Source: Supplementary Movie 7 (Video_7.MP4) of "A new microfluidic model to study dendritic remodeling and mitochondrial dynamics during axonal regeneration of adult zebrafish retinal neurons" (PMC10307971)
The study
The authors culture retinal neurons from adult zebrafish in microfluidic devices, where 450 µm microgrooves connect a compartment for cell bodies and dendrites to an axonal compartment. They cut axons by vacuum suction at day 3 in vitro (DIV 3) and film them live.

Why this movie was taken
To test whether single mitochondria can be followed in retinal ganglion cell axons after cutting. Cells come from the gapmito line: the gap43 promoter drives EGFP in mitochondria and TagRFP in plasma membranes of outgrowing neurons. One greyscale panel is shown, presumably the mitochondrial EGFP channel (not labelled). The groove-like bands at left are probably the microgroove ends and the open area the axonal compartment (also not labelled). Confocal imaging, about 5 h after the cut, one frame every 5 s for about 25 min. No scale bar or clock is printed.

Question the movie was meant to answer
What do the mitochondria, and the axons carrying them, do during this period after the cut?

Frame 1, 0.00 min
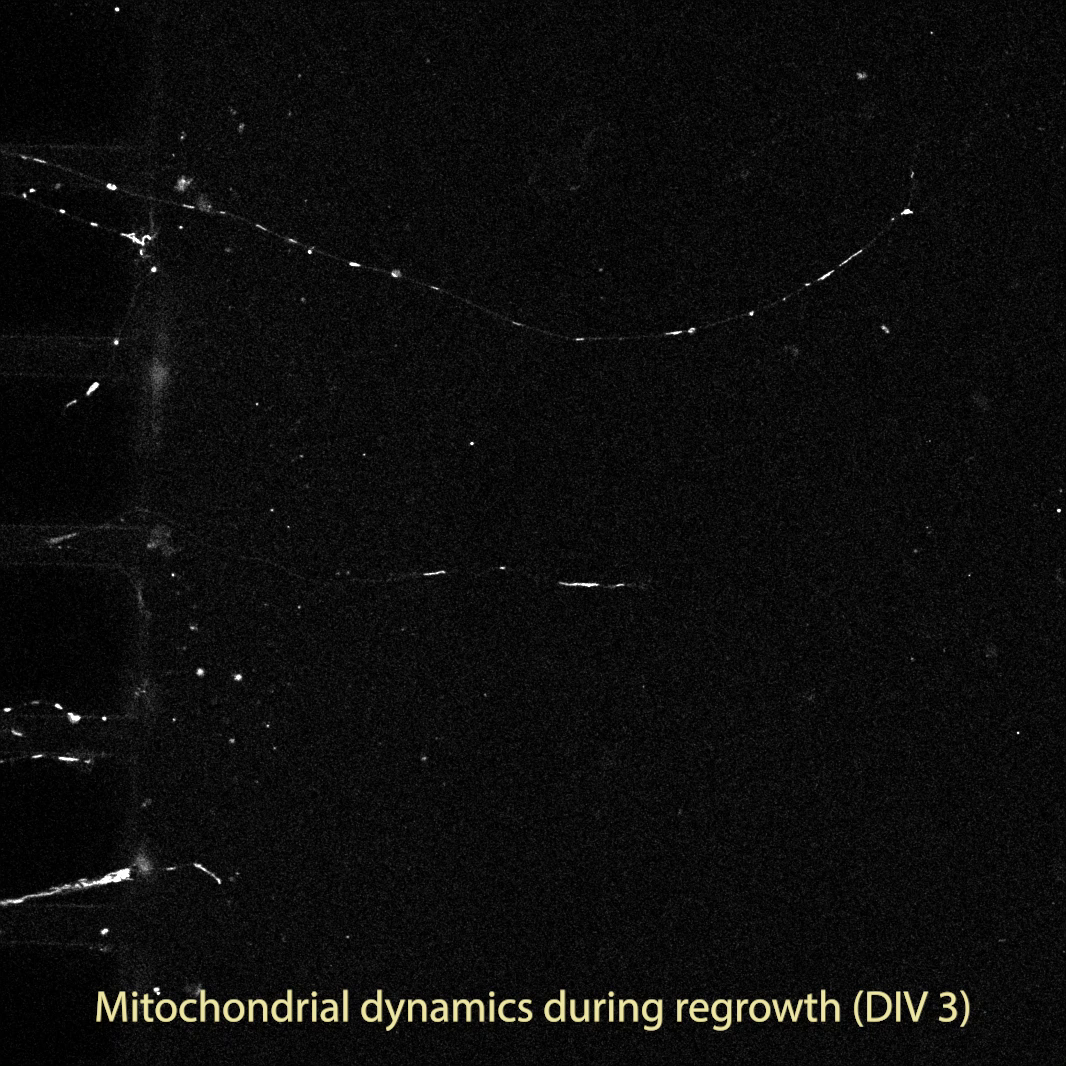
These are axons of adult zebrafish retinal neurons, probably retinal ganglion cells, about 5 h after suction severed their distal parts. The cell bodies lie out of view beyond the grooves, so each axon depends on them for new membrane, proteins and most of its mitochondria. In other neurons, kinesins carry mitochondria outward along microtubules and dynein carries them back, while others stay docked, supplying ATP and buffering calcium. The gap43 promoter is active in growing neurons, so the mitochondrial EGFP should mark axons in a regrowth programme. The movie asks whether organelles can be followed singly while these axons rebuild.

The axons are at different stages. One reaches far into the open compartment, carrying mitochondria as separate dots and short rods, with longer or closely spaced ones in its distal stretch and a thin, faint tip beyond the last bright cluster. A second holds few mitochondria along its shaft but has an elongated group near its end. At the groove mouths, one axon ends in a tangled mitochondrial cluster, perhaps a stalled or turning tip, and a densely loaded axon or bundle sends out only a short process. The long axon has probably regrown, though it could have escaped the cut. One frame cannot separate moving from docked mitochondria.

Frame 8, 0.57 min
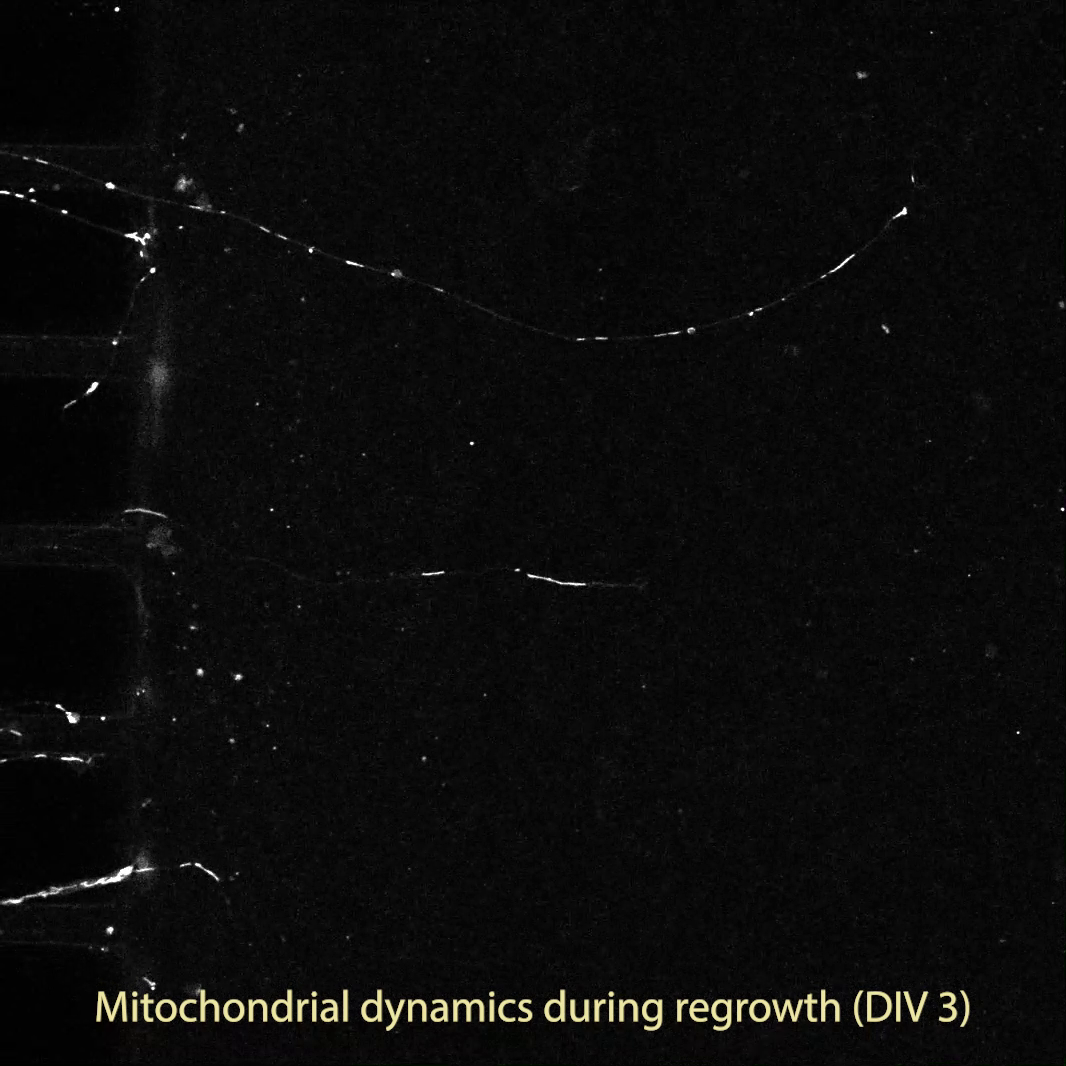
Mitochondria are already moving in both directions along what is probably one axon, the second, shorter one. In the groove that appears to feed it, a single elongated mitochondrion slides outward in every successive frame, covering about two of its own lengths in half a minute and bending over the groove mouth as it follows the axon. That steady run fits kinesin-driven transport from the cell body. Meanwhile, a rod peels off the group near the axon's end and starts back toward the cell body, probably pulled by dynein, while a rod between them barely shifts and is probably docked. The faint tip does not visibly advance, so this traffic is not tied to elongation over this interval.

In the long axon, several dots hold position while a small mitochondrion runs homeward toward one of them. Larger distal rods join and part without clear net movement.

One correction: the tangled cluster is probably a bend or branch point rather than an end, because a faint process continues from it to mitochondria in the neighbouring groove.

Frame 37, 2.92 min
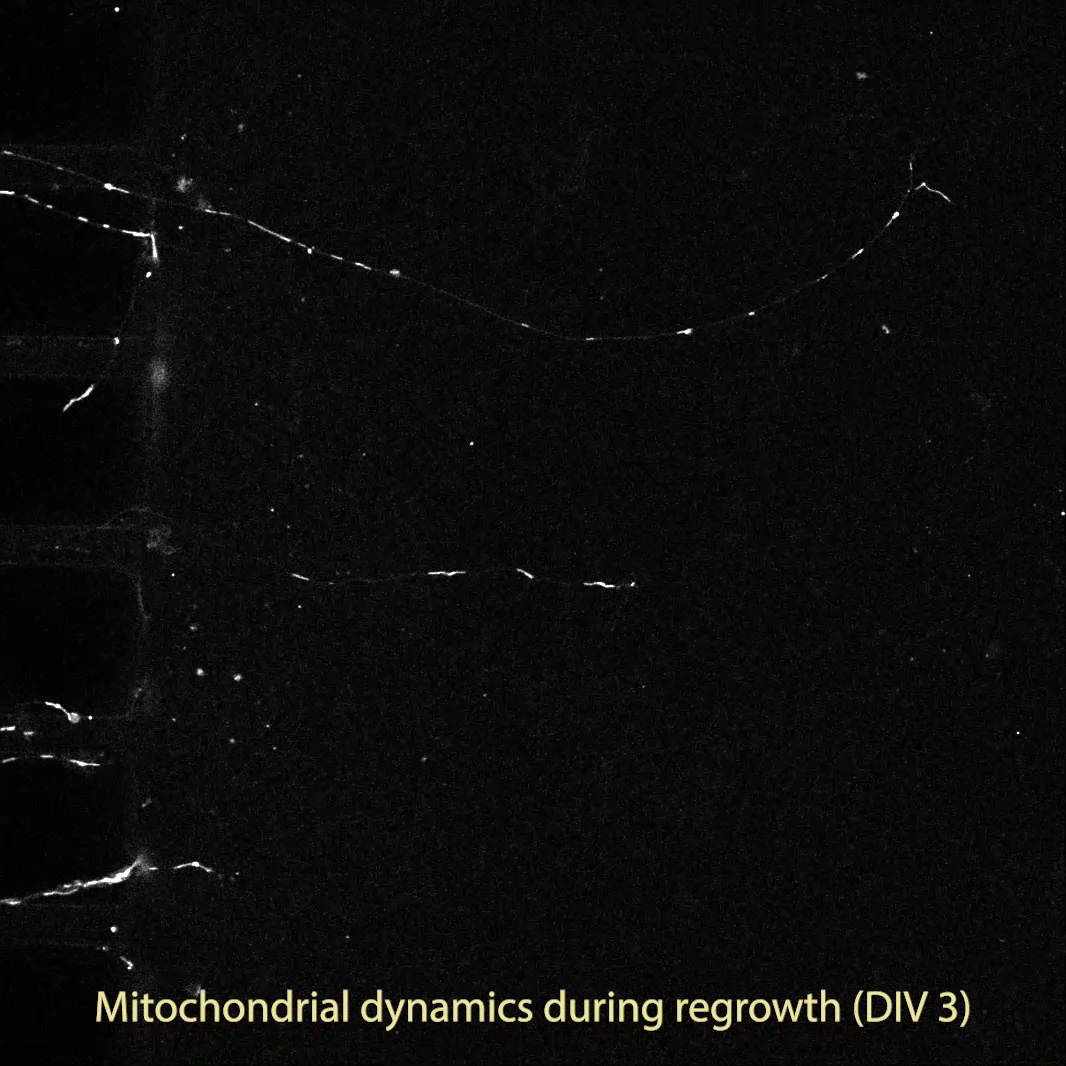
Transport is now carrying mitochondria through the axons and into their ends, in both directions at similar speed. In the second axon, the rod that peeled off the end group reaches the docked rod by about 1.3 min, emerges on its groove side at about 1.9 min and keeps heading home. It meets the outbound mitochondrion at about 2.2 min, and both straight paths continue beyond the meeting point. They therefore most likely cross, one on dynein and the other on kinesin, with part of the outbound signal running on past the docked rod toward the tip. The end group also slides farther into a tip already outlined by faint signal, so this is filling.

At the long axon's tip, mitochondria pass the former distal cluster and enter a side process, so the ending now forks. This could be a new branch or an existing one becoming filled. A long mitochondrion enters this axon from its groove at about 1.75 min and runs steadily outward past several docked dots, which hold position.

The tangled cluster straightens into an angled chain, supporting a bend. In the bundle's short process, the hooked end begins to draw back after about 1.2 min.

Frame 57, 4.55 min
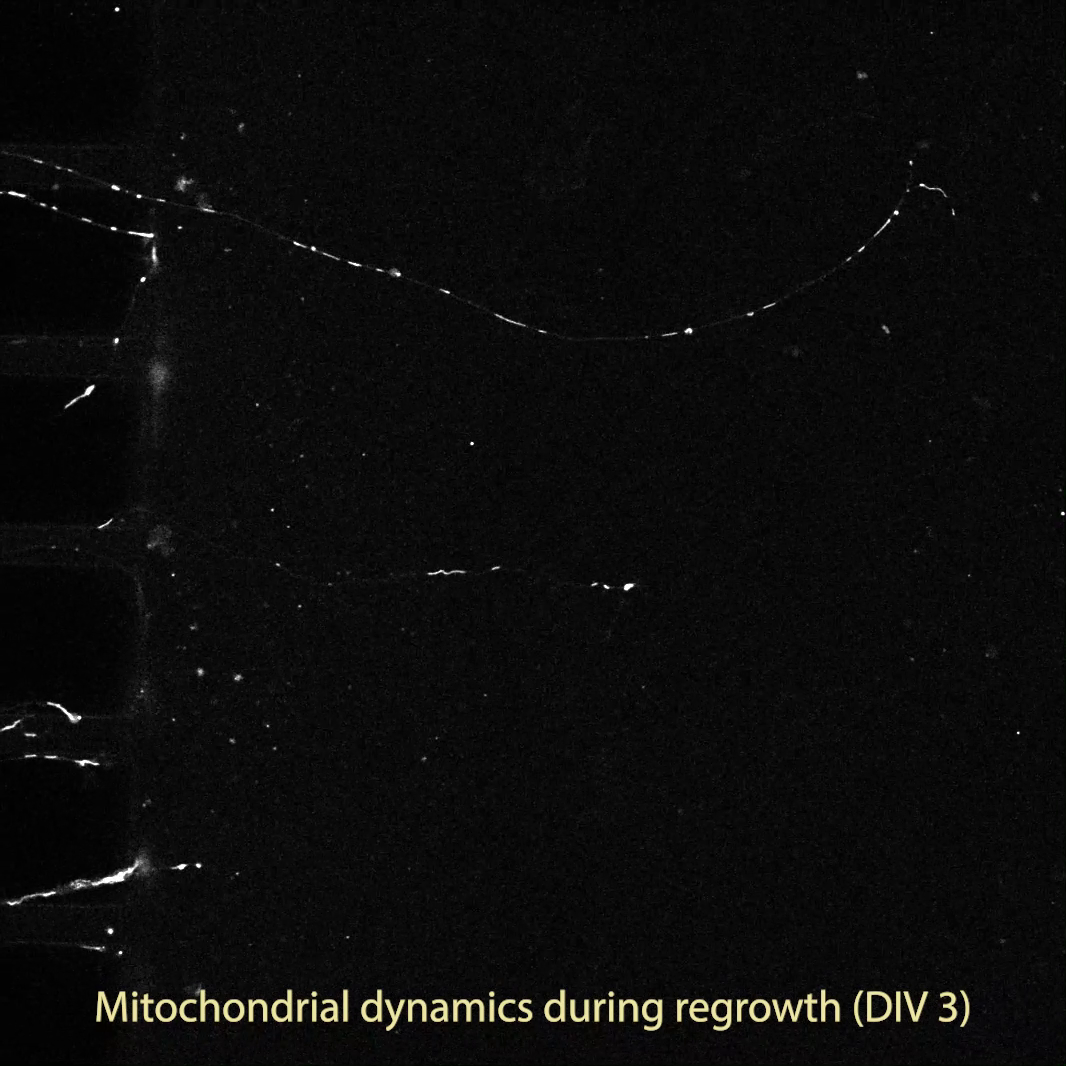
Long, nearly uninterrupted runs show that these axons keep working transport in both directions while many mitochondria stay put. In the second axon, the homeward mitochondrion keeps a steady pace, rounds the groove mouth and enters the groove, then stops at about 4.15 min and starts to slide slightly back outward. This fits dynein transport ending in a pause, with an opposing pull taking over. At this axon's end, the elongated group shortens into one bright body trailed by dots. Mitochondria may be packing, contracting or dividing there, but the tip does not clearly advance. A very faint side process now leaves this end.

In the long axon, the mitochondrion that came out of the groove passes the docked dots one after another, slows near some of them and emerges beyond the last as an outbound rod. Docking there does not block the shaft, and the unbroken path from the groove fits kinesin. Mitochondrial signal also reaches slightly farther along the curved side process, compatible with growth or filling.

The bundle's short process has lost its hooked end by about 4 min, and its mitochondria gather into compact bodies nearer the groove, so one ending is withdrawing while the others are supplied.

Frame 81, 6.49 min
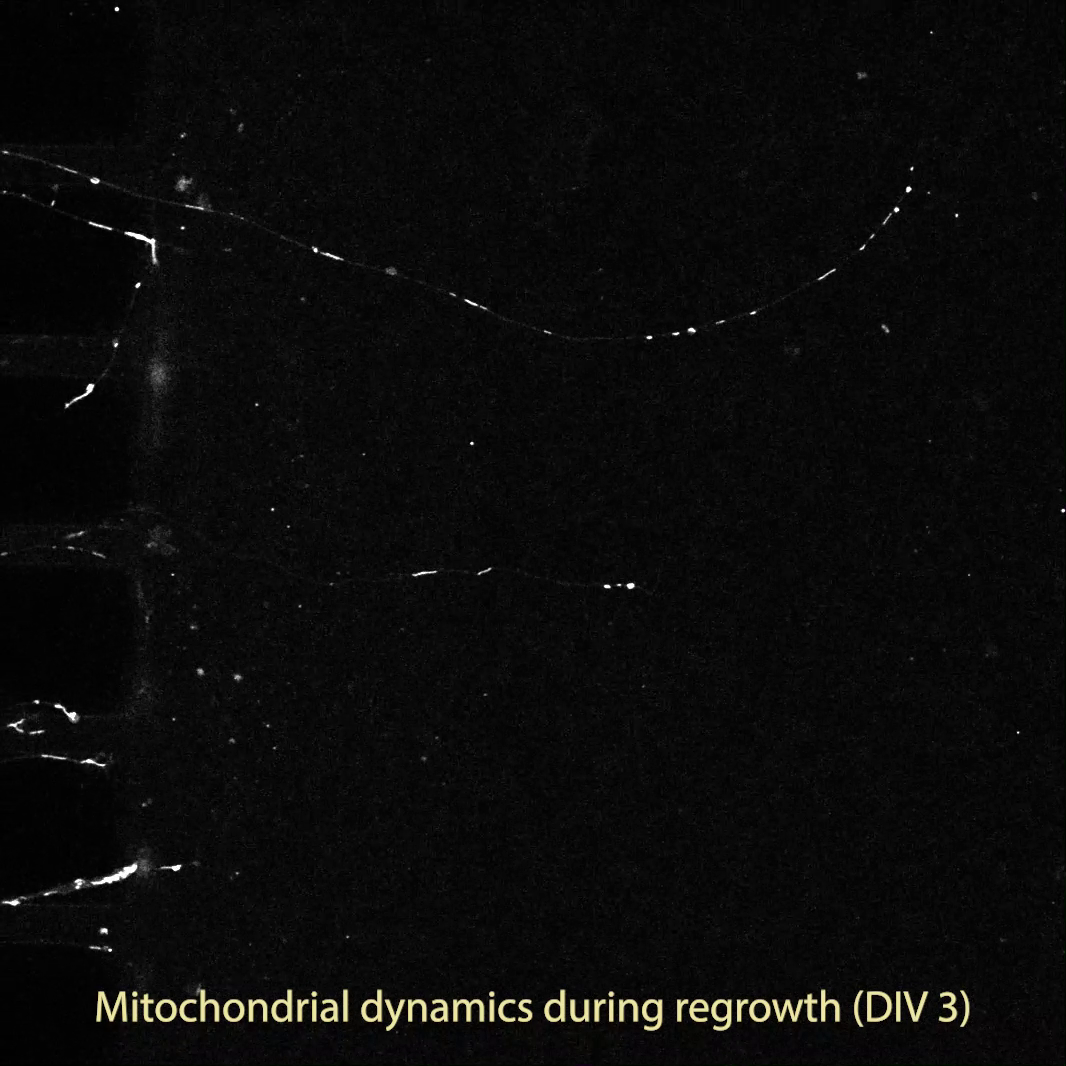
The axons redistribute mitochondria while some endings creep forward. At the long axon's end, the curved mitochondrion backs out of the side process and runs homeward well past the fork by about 6.5 min, which fits dynein. One dot stays at the branch's far end, so the earlier extension of signal there was temporary filling. The outbound rod that emerged earlier in this axon runs on until about 5.2 min and parks at a distal docking site.

In the bent axon, small mitochondria leave the corner chain, thread past a stationary dot and approach the cluster in the neighbouring groove. This confirms continuity and fits kinesin delivery to the probable ending. A faint process also reaches outward from the corner, beyond the mitochondria, suggesting a second branch. The short axon beside the dense bundle edges forward within its groove.

The homeward mitochondrion in the second axon's groove slides back toward the mouth by about its own length until about 5 min, lingers, then moves inward again, so opposing motors probably contest it. A small mitochondrion runs homeward along the shaft behind it. Below, an elongated mitochondrion or short train moves outward in another axon or branch. The second axon's central rods touch and then separate, while its end holds position.

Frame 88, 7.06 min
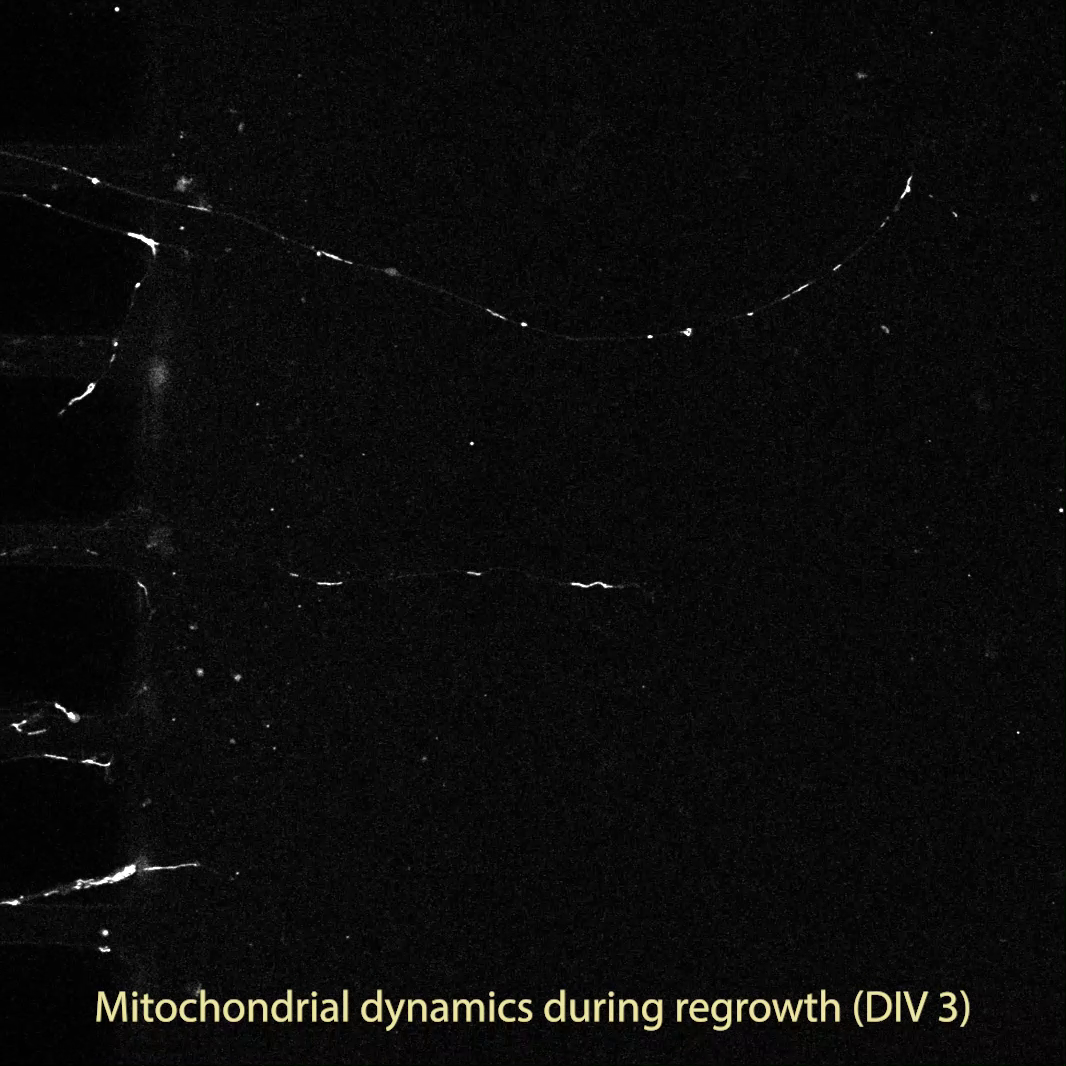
Docking in these axons now looks reversible. In the second axon, one of the two central rods travels steadily back toward the cell body, covering several of its own lengths behind a smaller homeward mitochondrion, while its neighbour barely shifts. This suggests that dynein engages organelles individually rather than the whole shaft retracting. The two compact bodies near that axon's end become one longer, wavy chain that also shifts homeward, while the faint tip stays put. The earlier packing was therefore transient; stretching, overlap or fusion could explain the chain.

In the groove, the outbound mitochondrion rounds the corner quickly, then slows along the chamber wall instead of joining the second axon, supporting a separate axon or branch. In the densely loaded bundle's short process, mitochondria spread outward into a thin filament, which could be filling or growth.

At the long axon's end, separate bodies gather into an elongated one near the fork. Farther back, rods redistribute between stationary dots, without clear axon lengthening.

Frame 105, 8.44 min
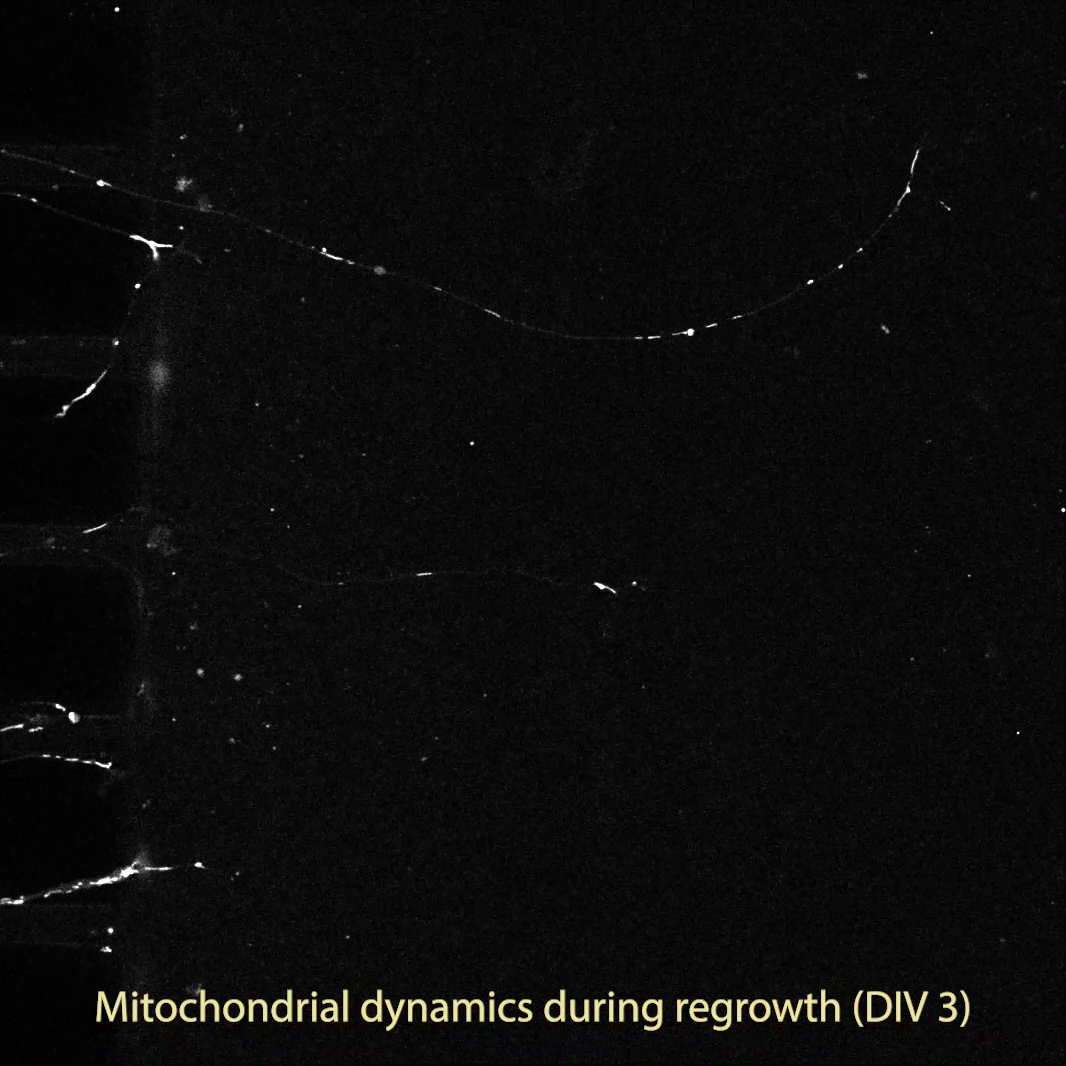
Homeward transport is now emptying the second axon's shaft, probably through dynein. The elongated mitochondrion that undocked runs steadily around the groove mouth and into the groove, behind a smaller one that races ahead and then slows. The rod that had seemed docked also creeps homeward, by about three of its own lengths, so its anchorage was reversible too. The chain near the tip shortens again into a compact body and a dot, but the tip does not clearly advance, so this clearance need not mean retraction.

Other endings are being supplied. In the bent axon, a rod passes two stationary dots and joins the distal cluster, while mitochondrial signal extends from the corner into a faint side process, revealing a probable branch point. At the long axon's fork, a thin mitochondrion pushes farther into one arm, leaving a dot near its base. Both changes could be filling of existing processes or new growth. The outbound mitochondrion along the chamber wall slides on and fades, perhaps out of focus.

